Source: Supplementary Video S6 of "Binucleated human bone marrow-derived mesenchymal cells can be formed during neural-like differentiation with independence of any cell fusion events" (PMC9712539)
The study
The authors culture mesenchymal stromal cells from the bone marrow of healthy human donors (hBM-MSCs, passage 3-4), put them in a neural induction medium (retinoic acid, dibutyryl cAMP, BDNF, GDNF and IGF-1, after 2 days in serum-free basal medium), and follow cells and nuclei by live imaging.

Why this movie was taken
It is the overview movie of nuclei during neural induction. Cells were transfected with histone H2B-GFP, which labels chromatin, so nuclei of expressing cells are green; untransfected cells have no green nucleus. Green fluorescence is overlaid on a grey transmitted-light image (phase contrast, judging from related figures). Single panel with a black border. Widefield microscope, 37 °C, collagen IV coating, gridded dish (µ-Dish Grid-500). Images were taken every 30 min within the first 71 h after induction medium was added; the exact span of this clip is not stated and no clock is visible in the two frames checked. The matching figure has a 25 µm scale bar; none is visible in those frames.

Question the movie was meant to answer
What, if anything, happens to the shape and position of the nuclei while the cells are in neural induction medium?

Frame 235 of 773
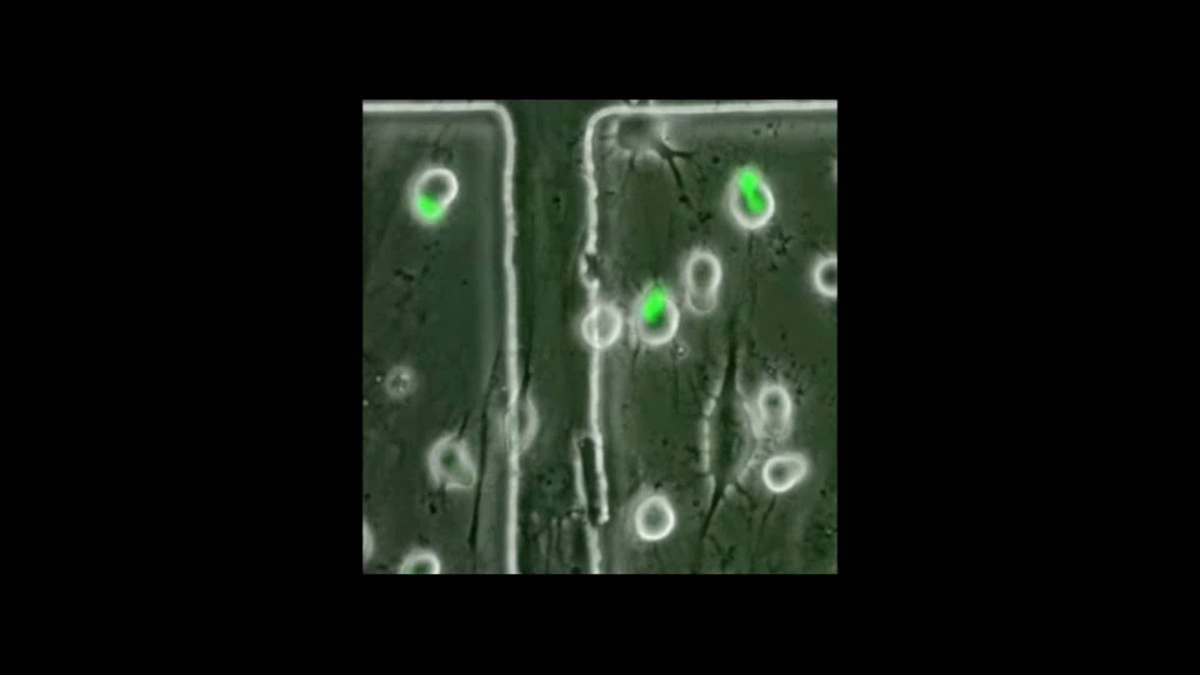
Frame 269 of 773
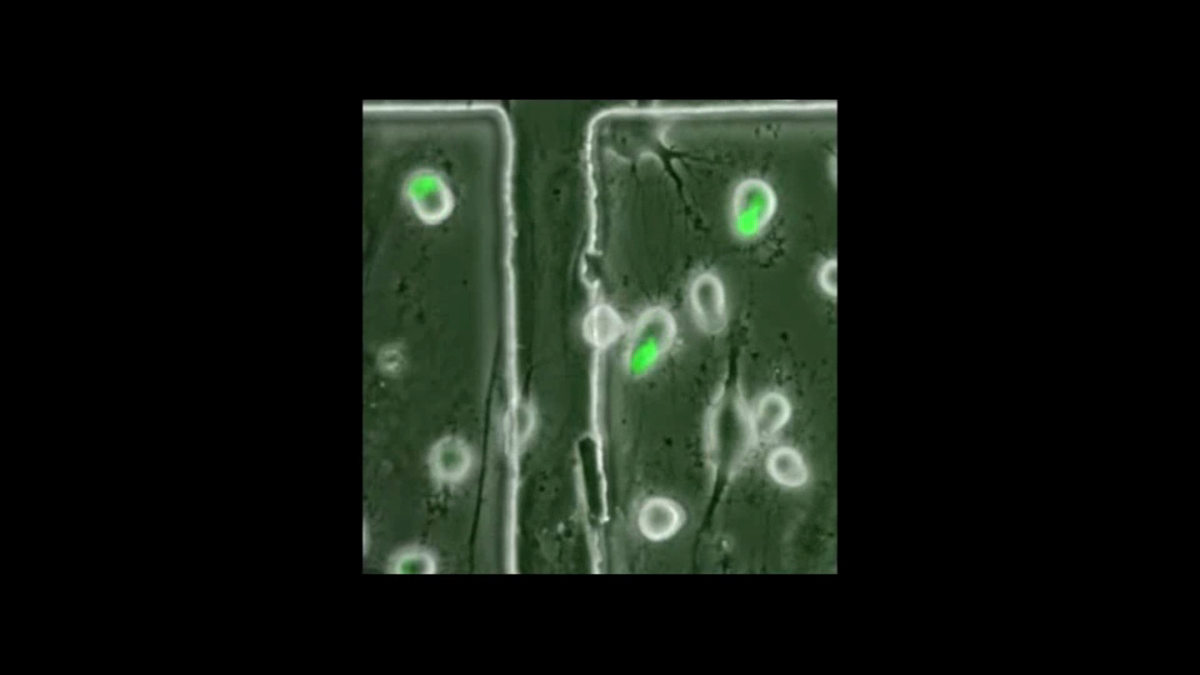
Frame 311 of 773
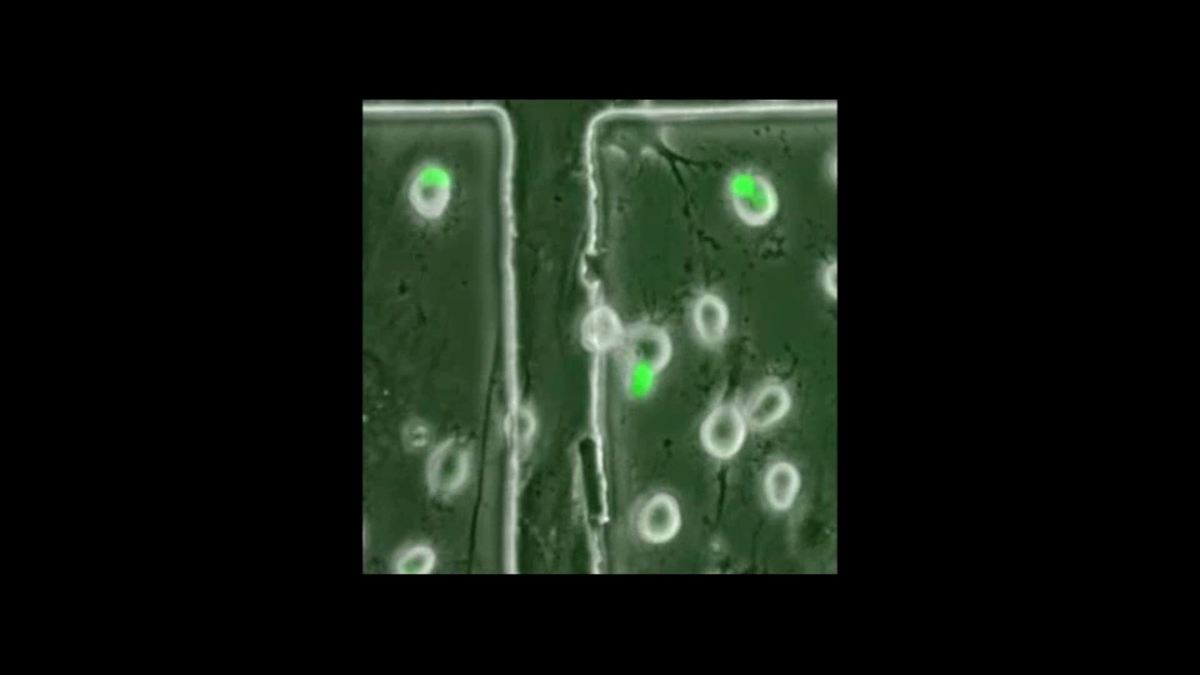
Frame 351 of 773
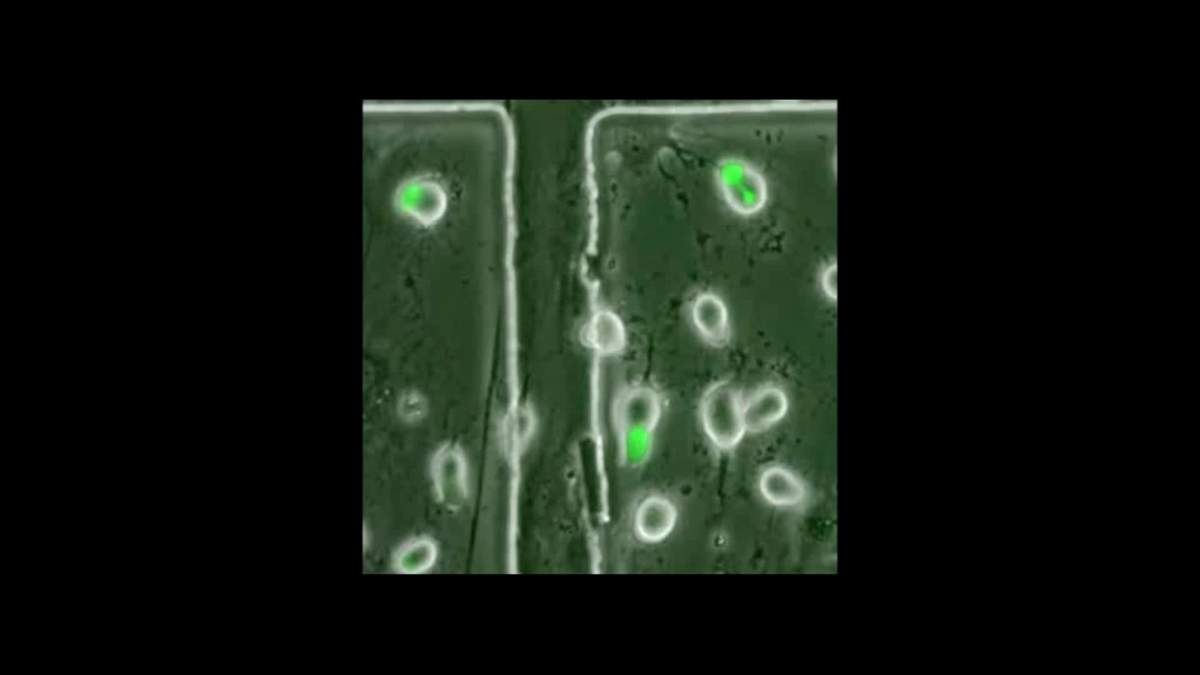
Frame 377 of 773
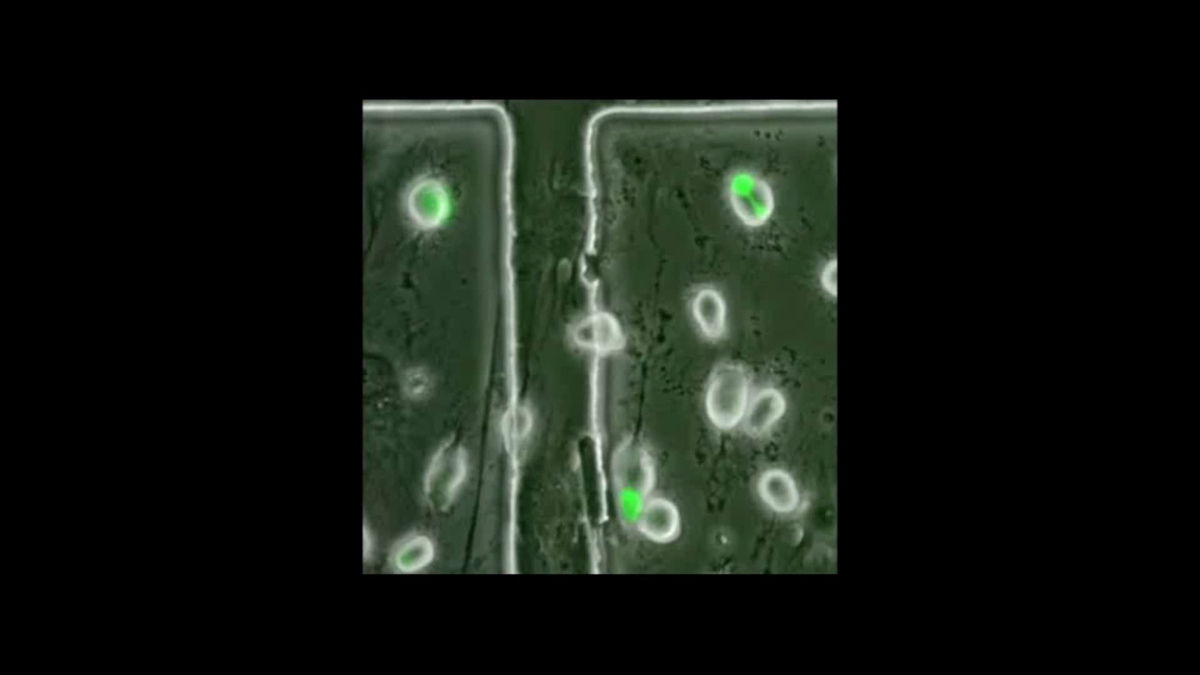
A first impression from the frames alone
A waist in a rounded cell becomes two lobes on a thin bridge that outlast respreading. Seen: the nucleus is waisted at 235-287, dumbbell-like at 351-463, and has a large and a small round lobe on a thin bridge at 749-771 in a flat cell. Established knowledge: reshaped lamina or cytoskeletal restraint can stabilise lobes. Inference: the deformation has become structural. It could also be an early step toward pinching off a nuclear bud, giving a micronucleus or binucleate appearance without mitosis. Two smooth round lobes on a thread look as if each relaxes separately while the neck is held.

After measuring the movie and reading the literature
Two-lobed nucleus kept briefly after cell flattens
A bone-marrow stromal cell's single nucleus is squeezed into a large and a small lobe while the cell is round, and still has that shape for the last few hours of the movie after the cell flattens, as the authors themselves reported.

What cannot be tested here comes first: there are no stacks, no lamin or cytoskeleton stain, no perturbation, and the movie stops soon after the cell flattens. Whether the shape has become structural is therefore open.

The observation itself is real for one nucleus. It begins as one smooth oval (solidity 0.95-0.97). After the cell rounds it develops a waist, and in most images at frames 359-517 it is a dumbbell (solidity 0.79-0.88). The cell flattens at about frame 737, and a large and a small lobe are visible in 5 of 5 flat images. Signal between them is roughly half the large lobe's brightness, partly from blur, and the small lobe keeps about a quarter of the signal.

Two limits matter. The 773 frames contain 93 real images at 30 min intervals, so the flat stage lasts 2-2.5 h by count, or about 3.5 h by the labels in Fig. 4. And for about 12 h before flattening (frames 533-733) the small lobe cannot be resolved, so continuity there is inferred.

Over the last four images lobe spacing falls from 13.9 to 12.0 µm and the neck tends to widen. This leans toward slow relaxation and against pinching off, in one nucleus. In Video S15 a tailed, non-lobed nucleus also outlasts respreading before rounding out over about 12 h or more. Simply surviving for a few hours is thus not special. In Video S16 one lobed nucleus keeps two distinguishable lobes for about 15 h, faintly to 18 h; yet its outer waist nearly vanishes at times within about 5 h, which speaks against a rigid dumbbell. Lobed nuclei in round cells also appear in Videos S9, S12 and S13.

The source paper already reports this. Fig. 4 marks this exact nucleus with yellow arrows through +48 h, and the text says lobed nuclei kept their shape for hours after reversion, leaving open whether the lobes fuse. Legends to Figs S7 and S8 agree; those images could not be displayed. A 2024 paper describes lamina and nucleoli in such nuclei.

What shapes or holds the neck is untested. Vimentin at concavities and lamina breaks at chromatin stalks are precedents from tumour cells only. The small lead left is whether an internal partition outlives recovery of the outer outline. It needs confocal stacks with lamin staining and longer imaging.

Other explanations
1. Neck actively fixed by lamina or a cytoskeletal ring (about 18%, could coexist): S16's lasting line between lobes is compatible; no marker tests it, and the main neck tends to broaden. Vimentin at nuclear concavities (PMC11647624) is a precedent in cancer cells only.
2. Early pinching-off toward a micronucleus or binucleate cell (about 7%): the Fig. S8f legend reports fixed cells with two unconnected lobes, so it may happen elsewhere; here neck peak (69-79) and small-lobe share (0.25-0.30) are steady and the lobes move closer. A bridge already cut but hidden by blur is not excluded.
3. Two nuclei from the start, by fusion or earlier division (about 3%): one smooth oval in 4 of 4 pre-rounding images profiled; no merging of green cells seen.
4. Projection or blur makes a folded nucleus look lobed (about 2% for the flat stage): weak there because the cell is thin, but real for images 63-87.

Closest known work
PMC9712539 (source, opened): same cell, same shape, same statement that lobes persist for hours. Left over: only shape measurements on one nucleus per movie.
PMC10848534 (2024, cites the source as the authors' previous work; opened at passages): tail-less, tailed and lobed nuclei in the same kind of cells, lamin A/C along the envelope, nucleoli in each lobe but none in the connecting region; it focuses on cells that stay round, so respreading was not its test.
PMC3206950 (opened at passages): interphase buds on chromatin stalks giving lamin B1-negative micronuclei with blebbing; tumour cells with double minutes, not large lobes.
PMC11647624 (opened at passages): vimentin at nuclear concavities in breast cancer cells; a possible neck holder, untested here.
PMC9377710 (abstract opening only): bilobed nuclei with nuclear F-actin in Xenopus egg extract.

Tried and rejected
Distance-transform neck ratio: failed when lobes overlapped, so replaced by line profiles. Automatic tracking missed images 0-6; checked by eye and, for images 0, 3 and 6, by profile. Total GFP as a DNA measure: rejected, since it follows rounding, focus and display scaling (139,949 to 60,845 to 102,376). The S15 neck detector read about 1 although a tail was visible, so solidity and images were used there; the same weakness means S16 neck ratios near 1 do not prove the waist is gone. S16 area falls from 1,506 to 556 px by the end, so its last images are weak. First viewing crop cut off the nucleus.

